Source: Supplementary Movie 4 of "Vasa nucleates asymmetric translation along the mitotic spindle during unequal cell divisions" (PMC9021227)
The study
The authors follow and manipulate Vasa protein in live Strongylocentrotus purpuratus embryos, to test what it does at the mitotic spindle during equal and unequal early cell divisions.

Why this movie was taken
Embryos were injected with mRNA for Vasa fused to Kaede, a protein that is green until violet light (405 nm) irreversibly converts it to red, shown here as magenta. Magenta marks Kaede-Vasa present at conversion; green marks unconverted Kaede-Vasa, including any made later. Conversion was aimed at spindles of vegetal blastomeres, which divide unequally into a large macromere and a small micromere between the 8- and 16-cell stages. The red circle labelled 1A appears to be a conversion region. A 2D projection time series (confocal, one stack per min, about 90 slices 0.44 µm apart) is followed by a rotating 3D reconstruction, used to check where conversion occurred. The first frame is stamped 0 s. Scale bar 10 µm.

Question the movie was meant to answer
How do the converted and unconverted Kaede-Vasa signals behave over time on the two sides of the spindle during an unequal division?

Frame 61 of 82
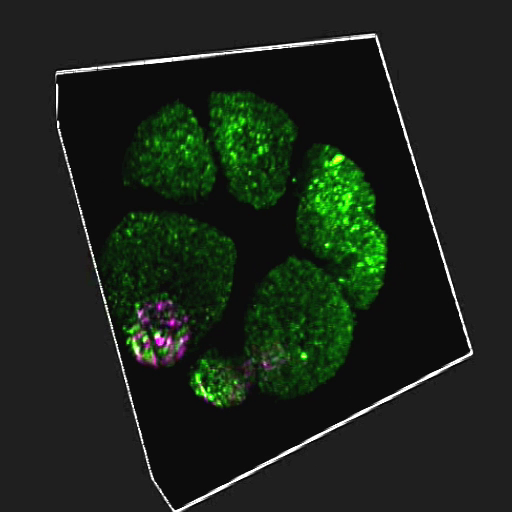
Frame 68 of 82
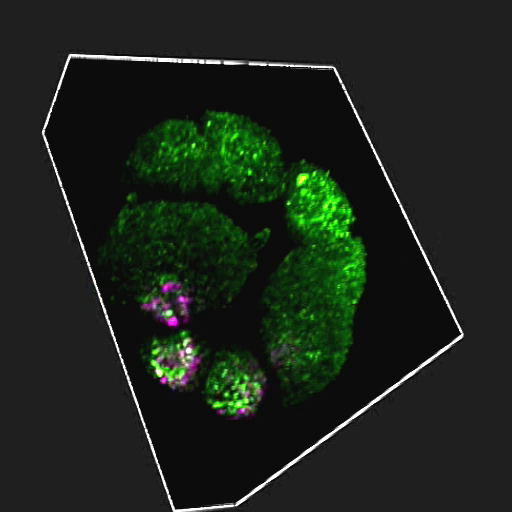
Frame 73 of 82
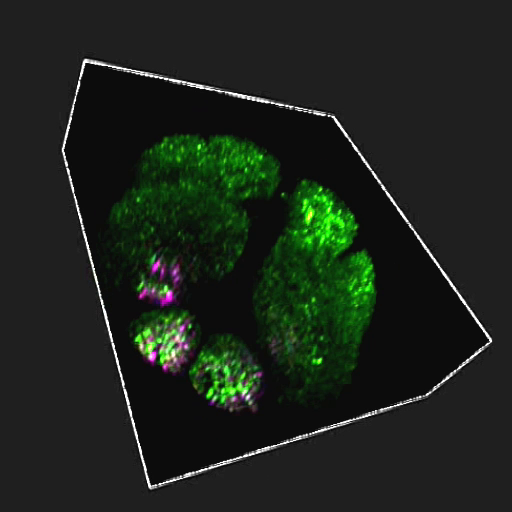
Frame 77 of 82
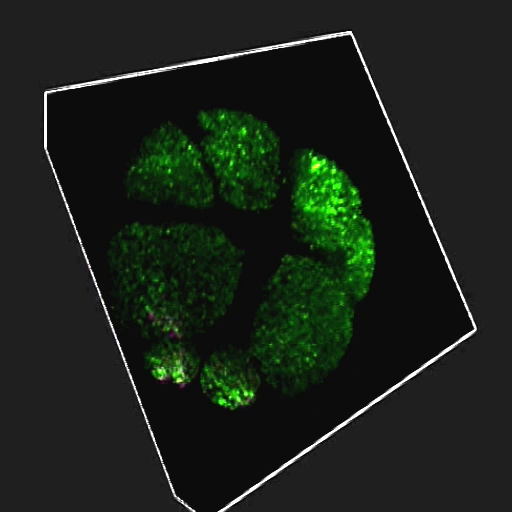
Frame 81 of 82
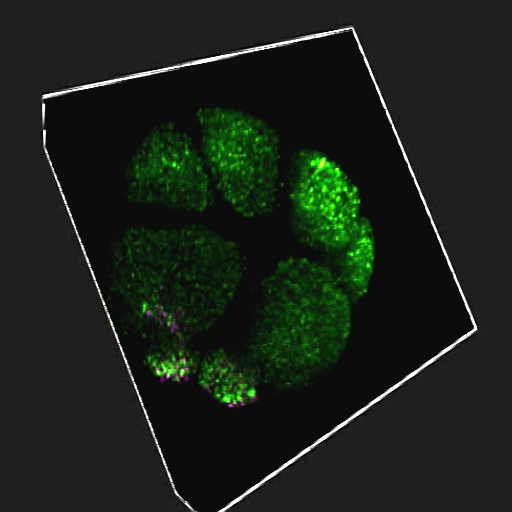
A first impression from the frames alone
The macromere remnant stays almost purely converted while the micromere granules are mixed, so granules may exchange Vasa more slowly than assumed. Seen: once the furrow separates the two groups, the macromere cluster is dominated by converted Vasa with only a few unconverted granules. The micromere holds densely mixed granules. The macromere cluster keeps this make-up for several stacks, although unconverted haze surrounds it. Established: conversion is irreversible, and the region was centred on the animal-side part of the pool. Inference: fast exchange with cytoplasm should have diluted the remnant with unconverted protein. The mixed micromere granules may therefore partly reflect partial irradiation of the vegetal half, and not only free exchange. Alternatively, exchange may differ between the two cytoplasms or between spindle halves. This limits the note that the two forms come to share granules through exchange.

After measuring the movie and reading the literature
Misaligned colours exaggerate an "all-converted" Vasa remnant
In one dividing sea urchin cell, Vasa clumps left in the large daughter are richer in colour-converted protein than those in the small daughter, but they are mixed rather than pure: the colours are misaligned by about 2 micrometres, and the small-daughter side was already less converted before the cell divided.

Tests that would settle mechanism (raw registered stacks, sum projection, tracking of single granules, bleaching) could not be run. What follows concerns composition in one cell, 1A, unless stated.

When a vegetal blastomere divides, its spindle Vasa granules are split between macromere and micromere. The reader saw a macromere remnant almost purely converted beside mixed micromere granules, and suggested slow exchange or partial conversion of the vegetal half.

The difference is real: median converted fraction is higher in the macromere in 6 of 6 post-furrow stacks, 0.60-0.76 against 0.45-0.52. It is steady for five of them, as the reader said. Purity is not real. Magenta must be moved about 1.8 um to match green in 13 of 13 correctly paired stacks. Before that correction 21-54% of macromere granules look pure; afterwards 5-32% do. In the 3D frames cited, the offset wins in only 5 of 9, so there the correction is less certain.

The ordering precedes the furrow. At 2:10, granules inside the conversion circle have a fraction of 0.91 and vegetal granules outside it 0.63, with a green vegetal crescent around the emptied circle. This supports the reader's partial-irradiation idea in this cell. It is not the whole account: at 0:40 the halves differ less (0.65 and 0.57), and vegetal green excess roughly triples by 8:50, partly across a change of mask.

Exchange remains open. In 1A the animal half goes from 0.85 to 0.69 and the vegetal half from 0.69 to 0.51, but at different times. A bright patch near the furrow gains green unevenly. Against uptake, the half-converted remnant in Movie 5 stays at 0.80-0.91 until the last frame and its vegetal half near 0.05. In the neighbouring cell the micromere fraction rises and the macromere fraction falls until they meet near 0.4, which would fit release at mitotic exit. So the three cells do not behave alike, and I claim no common exchange rate.

The paper shows this cell and plots vegetal green above animal green with equal red (Fig. 2d-f), and concludes that Vasa moves little in M-phase (Fig. 3). Supplementary Figs S2-S4 were read as legends only. In what I read, the offset and the less converted vegetal half are not discussed. The finding is mostly ordinary; what remains is a caution, from one cell, about registration and starting conversion when reading the V/A green ratio.

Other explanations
(1) Slow exchange. FOR: macromere medians flat for 5 stacks (6:50-9:30); animal-half f about flat, 0.82-0.74, from 2:50 to 8:10; Movie 5 remnant 0.80-0.91 while the vegetal half stays near 0.05. AGAINST: animal f falls from 0.85 to 0.78 by 3:30 and to 0.69 by 10:10; one bright patch goes from 0.84 to 0.61, not steadily (0.79 at 6:50). About 0.5 as a contributor.
(2) Vegetal-side new synthesis, the authors' reading. FOR: vegetal green sum about triples; OPP/HPG data in the paper. AGAINST as sole cause: vegetal granules already mixed at 2:10. About 0.5 as a contributor; not tested by this movie.
(3) Exchange differs between the cytoplasms or halves. Endpoint falls are alike (0.15-0.18 from 2:10 to 10:10), but timing is not: the animal half falls early and the vegetal half at furrowing. Weak evidence either way; about 0.2.
(4) Release and redistribution at mitotic exit. FOR: left cell, micromere f 0.19 to 0.38, macromere 0.77 (2:10) to 0.40; mean magenta up in the micromere (24.9 to 35.0) and down in the macromere remnant (38.5 to 25.4). Focus and brightness flicker not excluded. About 0.5 for late stacks, 1 cell.
(5) Registration artefact alone. AGAINST: the difference survives registration in 6 of 6 stacks. About 0.05.

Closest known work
PMC9021227 (source, opened) is nearest: same cell, same macromere/micromere difference, and the slow-exchange conclusion. Left as new, as far as I read: the measured 1.8 um offset and the less converted vegetal half before furrowing, both cautions on method from one cell. PMC12925329 (opened, first keyword passages only): Vasa and TDRD7 granules on the sea urchin spindle; no photoconversion in those passages. PMC8331183 (not opened, abstract only): anchoring of a Vasa homologue in C. elegans germ granules. Three further searches did not return the authors' earlier Kaede-Vasa paper.

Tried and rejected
Zero-shift correlation on the merge: dominated by circle, label and codec; masked single-channel magenta resolved it. Pairing: frame 24 pairs with frame 5 and frame 25 with frame 7; frame 6 dropped from ratios. Saturation: few pixels in the merge. Bleaching as the cause of green loss in the irradiated cell: green there falls 59 to 36 while an unirradiated blastomere goes from 51 to 56, so not simple imaging bleaching. Imaging light making red: unirradiated cell 3.0 to 4-5, irradiated far cytoplasm 3.0 to 8.7 by 2:10, so conversion or converted protein reached the cytoplasm. Movie 5 cytoplasmic magenta: unusable, background clipped to zero. Movie 5 offset: best shift (1,0), but only the merge was used, so codec bleed could hide one. My earlier statements that the make-up was not kept, and that both halves gain green in parallel, were withdrawn or narrowed after checking the time courses in checks.

